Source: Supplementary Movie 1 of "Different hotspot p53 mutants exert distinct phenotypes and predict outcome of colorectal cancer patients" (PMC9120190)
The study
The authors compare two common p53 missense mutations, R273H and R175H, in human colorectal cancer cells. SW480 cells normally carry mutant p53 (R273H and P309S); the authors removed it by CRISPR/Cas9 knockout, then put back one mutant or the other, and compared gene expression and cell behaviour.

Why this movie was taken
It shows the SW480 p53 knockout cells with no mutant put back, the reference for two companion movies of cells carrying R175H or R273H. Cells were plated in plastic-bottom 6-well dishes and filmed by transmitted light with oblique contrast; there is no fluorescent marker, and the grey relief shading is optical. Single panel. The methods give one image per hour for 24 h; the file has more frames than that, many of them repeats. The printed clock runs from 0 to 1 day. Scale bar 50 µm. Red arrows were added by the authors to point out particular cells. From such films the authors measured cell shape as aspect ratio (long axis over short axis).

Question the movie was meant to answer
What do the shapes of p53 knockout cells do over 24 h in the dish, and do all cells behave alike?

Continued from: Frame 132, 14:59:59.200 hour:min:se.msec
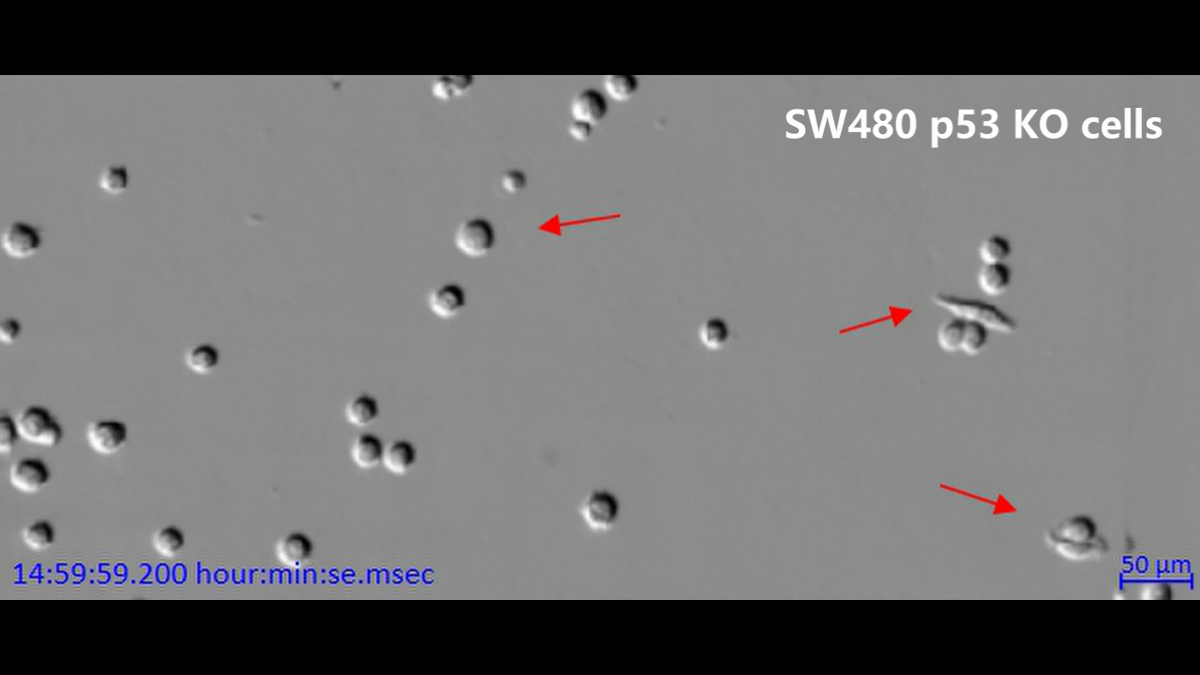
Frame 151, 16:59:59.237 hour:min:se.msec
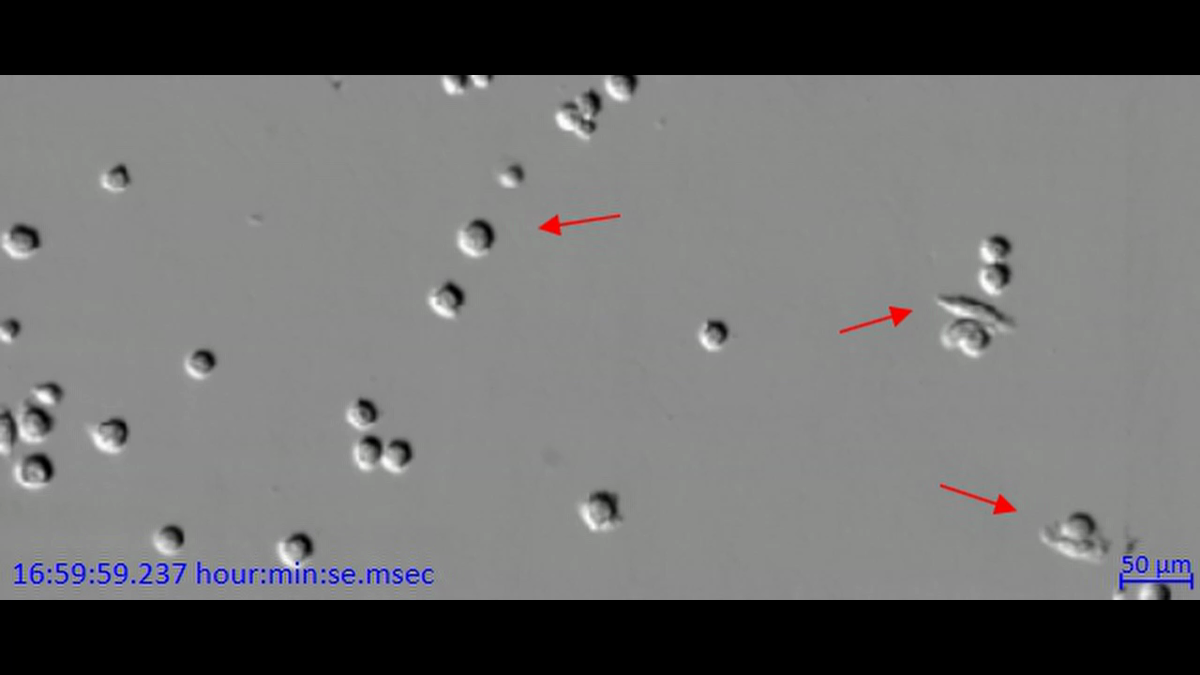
Spreading now reaches the round pair below the spindle, the third site where p53 knockout cells flatten, and again the two probable daughters differ. At sixteen hours the left one loses its round outline and becomes angular; by seventeen it is a low, ruffled body partly around its rounder sister, with a small projection toward the spindle. Integrin adhesions and actin-driven protrusion are probably beginning to outweigh cortical tension, about seven to eight hours after the division. The spindle beside them barely changes.

In the lower marked pair, the flat body widens modestly and its margin becomes ragged, suggesting active lamellae, while the cell on top stays round. The large isolated cell left of that pair shows small edge projections in both frames, so spreading may not require a neighbour, though these could also be blebs.

Near the top edge, a large cell gives way to two smaller touching bodies at sixteen hours, best read as division; the still smaller third body beside them was already there at fifteen. A round body at the lower left that had arrived by fifteen hours has gone again, one more loose cell, and the upper marked cell stays round.

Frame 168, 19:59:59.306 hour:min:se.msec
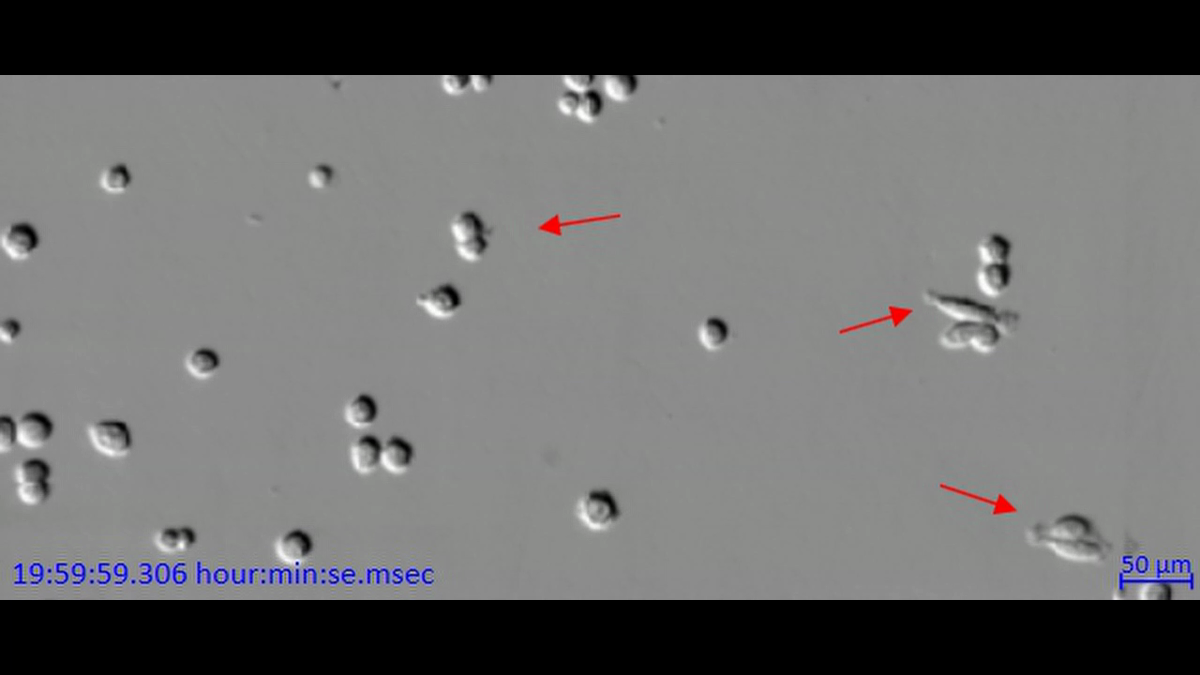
Division and late spreading now overlap in the p53 knockout population. The upper marked cell, round since plating but by now about a fifth wider, looks smoother by nineteen hours, then is two smaller touching bodies at twenty. A round cell at the left edge does the same. Their growth fits cells passing through the cycle without spreading, their loss of internal detail probably reflects mitotic entry, and drift is unlikely because each parent is replaced. The loose body near the upper marked cell moves off separately. Near the bottom edge, another cell has become two small bodies by eighteen hours, probably also by division.

In the lower marked pair, the round upper sister flattens into a lens, leaving two elongated bodies side by side, so their inequality was at least partly a delay. Below the spindle, the left cell becomes a low oval, while the spindle lengthens to nearly 65 µm. The round pair above it still does not spread, about ten hours after its probable division.

Isolated cells change too: the left-edge cell that had rounded earlier becomes lens- and then lemon-shaped again, and the cell below the upper marked one gains a point, so spreading does not require a neighbour. The large cell left of the lower pair extends side projections at nineteen hours but largely withdraws them by twenty.

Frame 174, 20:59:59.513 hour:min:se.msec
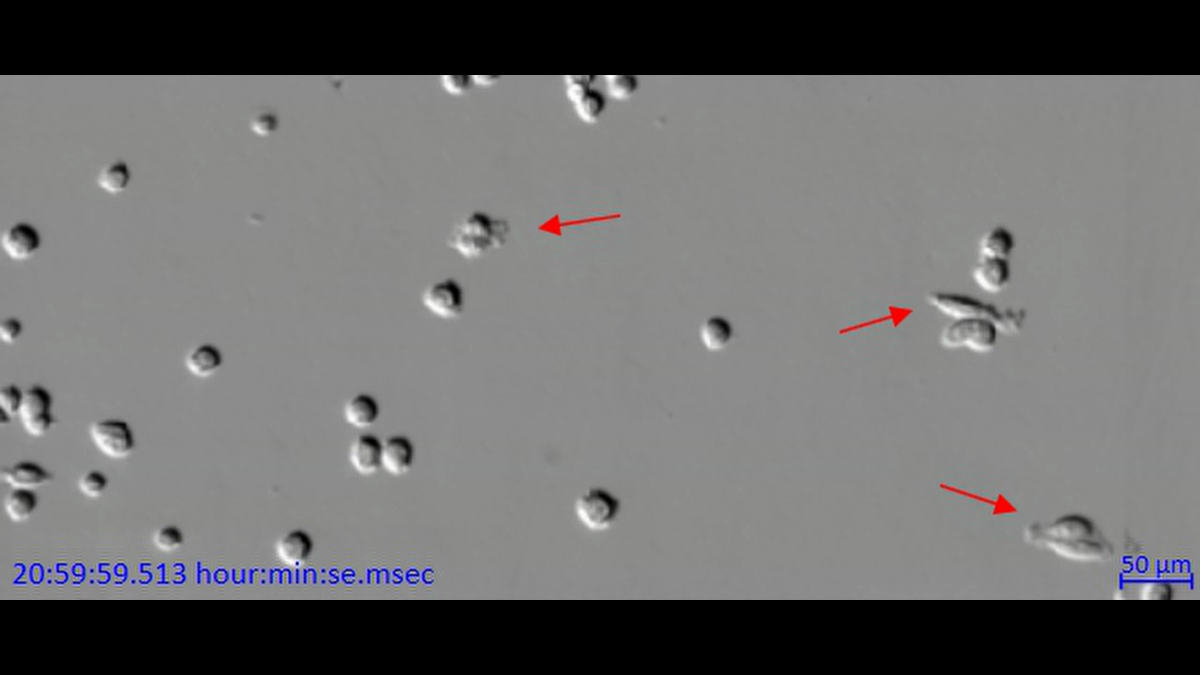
Some cells that have just divided now change shape faster than the p53 knockout cells did after plating. The upper marked pair, two smooth round bodies an hour ago, becomes a low, ragged mass with knobbly edge projections. The daughters have probably begun adhering and ruffling as cortical tension falls after mitosis, though blebbing death would look similar until the mass either flattens or breaks up. The pair above the spindle, still nearly round about eleven hours after its probable division, shows that mitotic exit alone does not bring spreading.

At the left edge, one of the two probable daughters becomes a lens about 30 µm long with pointed ends while its sister stays round: unequal spreading again, but within about an hour or two of division. Just above them, a smooth round cell gives way to two smaller touching bodies, probably another division.

Spreading remains reversible: the cell below the upper marked one withdraws its point, while the lemon-shaped cell stays angular. Near the bottom edge, one of the paired small bodies leaves, and a similar one appears about 65 µm away, suggesting weakly held sisters. The spindle persists, its far tip more ragged, and the lower marked pair barely changes.

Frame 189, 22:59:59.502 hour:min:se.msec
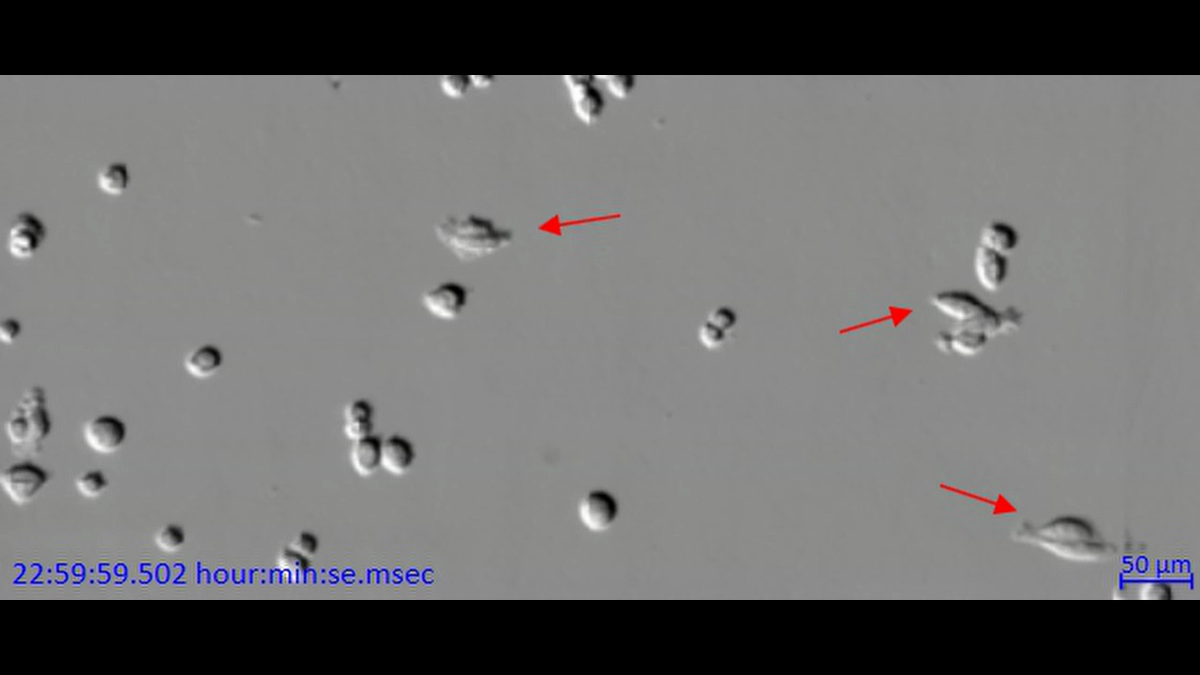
Mitosis now both undoes and precedes spreading in the p53 knockout cells. The lemon-shaped cell near the left edge loses its corners and becomes a smooth sphere within the last hour, probably rounding for mitosis as it dismantles adhesions and raises cortical tension. The large cell left of the lower marked pair also becomes smooth and round, so it may be entering mitosis too. Four round cells give way to two smaller, touching bodies, best read as divisions: the isolated central cell by twenty-two hours, then three others by twenty-three, one of them lengthening first.

After division, the upper marked pair flattens into a ridged, pointed sheet about 50 µm long, which favours adhesion over blebbing death. A recently divided pair at the left edge also becomes low and ragged. Below it, the lens and its round sister give way to one angular outline, so the sister has spread against it or left. The pair above the spindle finally changes, its lower cell drawing out into an oval and its upper one putting out a small process, about twelve hours after the pair formed.

The spindle's body thickens, but from tip to tip it shortens only slightly, from about 65 to 60 µm. The sisters beneath it become ragged, and one now flattens against it, so the boundary at its far end is lost.

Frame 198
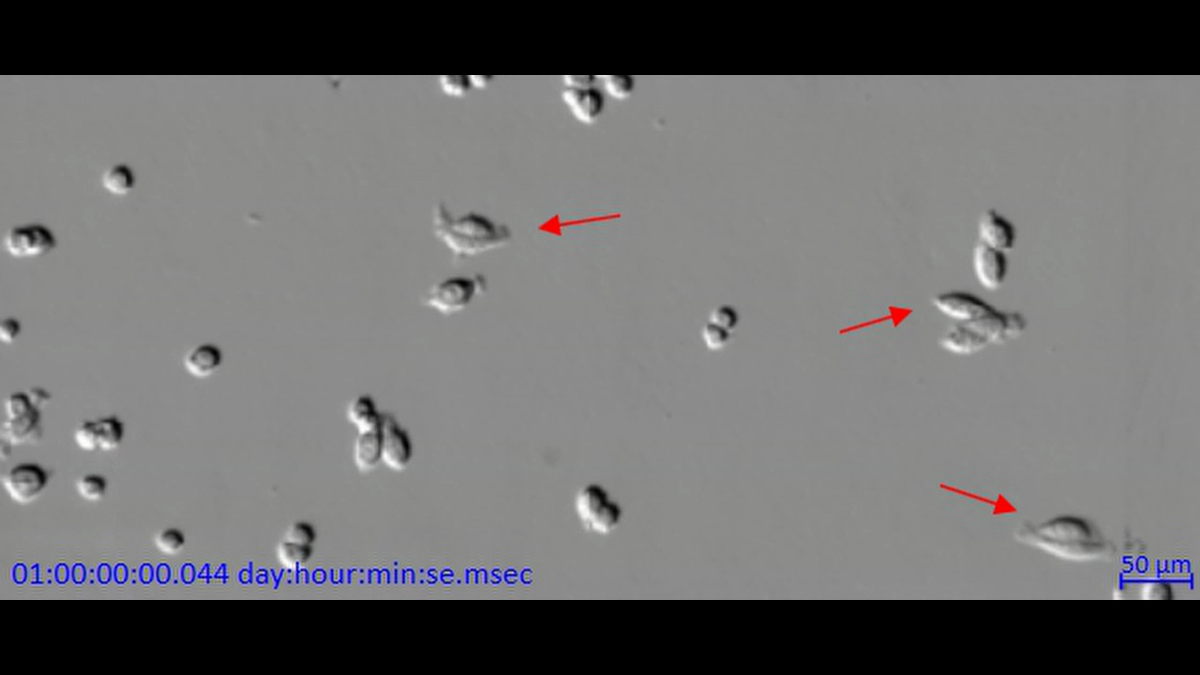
Both cells suspected of rounding for mitosis have now divided, so a p53 knockout cell that takes on a shape can give it up to divide. The formerly lemon-shaped cell and the large cell left of the lower marked pair were smooth spheres an hour ago; each is now two smaller, touching bodies, the first pair already rough-edged.

Other cells spread. The cell below the upper marked pair regains a point and extends a second projection opposite, probably by actin protrusion at two adhesion sites. In the cluster to its lower left, a round cell becomes a teardrop alongside its neighbour, which perhaps guides it. Near the left edge, the angular cell partly rounds up, so reversal continues.

After a day, these cells do not behave alike: a minority are spindles or flattened, while many remain round, singly or as probable sister pairs. Elongation therefore does not require mutant p53, but whether either mutant changes its frequency needs the companion movies.

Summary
After plating, each p53 knockout cell balances adhesion and actin-driven protrusion against cortical tension, and here rounding wins for hours. Nearly all cells are round at 0 h and most still are at 6 h; a few drift in or out, so grip is weak. Isolated round cells still widen, typically by 10–30% by 19 h, so they probably grow without spreading. One cell of the marked trio draws out by 8 h into a spindle about 55 µm long, which outlasts its neighbours, reaches about 65 µm after 20 h and then thickens. Other cells give way to touching pairs, best read as divisions, from 9 h and increasingly after 18 h. Probable daughters then spread at different speeds: the lower marked pair from about 12–15 h, the pair below the spindle from 16–17 h, the pair above it only from about 22 h, and the upper marked pair within about three hours of its division near 20 h. Shape is reversible: the first teardrop cell rounds up and later leaves its place, the lower marked cell shows a thin rim at 5 and 7–9 h that it withdraws before dividing by 11 h, and the lens-shaped cell near the left edge rounds by 23 h and divides by 24 h. Integrins, actin and myosin are inferred, not seen.

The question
The p53 knockout cells do not behave alike. Most start near an aspect ratio of 1 and many remain round, while a minority become spindles, lenses or flattened, pointed cells, and some round up again to divide. The 0 h and 6 h frames show the round start, 11 h the spindle beside round pairs, and 20 h and 24 h the later spreading. Part of this variety may predate the knockout: the SW480 line contains cobblestone, spindle-like and weakly adhesive sphere-forming subpopulations (PMC11379671). The movie answers clearly that shapes vary, but only partly how often: cells overlap, enter and leave, and the arrows, present from 0 h, mark sites that later spread, so they are not a fair sample. In the companion movies, by eye at 6 h, at least six cells are flat or pointed in the R273H field, against two with R175H and about three here; with one field each, that is only a hint of an R273H effect. Nor is there a field of unedited SW480 cells to show what p53 loss itself does.

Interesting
First, cells appear to divide without visibly spreading, as in the trio's lower cell at 9 h and the central isolated cell at 22 h. Knockout cells may need little adhesion for the cell cycle. I am fairly confident of the divisions, less of the missing adhesion, because the lower marked cell had a faint lamella that is easily overlooked; DNA and paxillin reporters, with growth on low-adhesion dishes, would test it.

Second, the upper marked cell stays round for about 19 h, yet its daughters flatten within about three. Mitotic exit may favour spreading, or deposited matrix may make the dish more adhesive with time. Confidence is low, because the pair below the spindle took seven to eight hours and the pair above it about twelve. Blocking mitotic entry, or plating on preconditioned dishes, would separate these.

Third, probable sisters often spread unequally at first. In the lower marked pair this was at least partly delay. They may inherit different adhesion or cortical machinery, or one may sit on the other. I am moderately sure of the pattern; 3D imaging of lineage-tracked, separated sisters would test it.

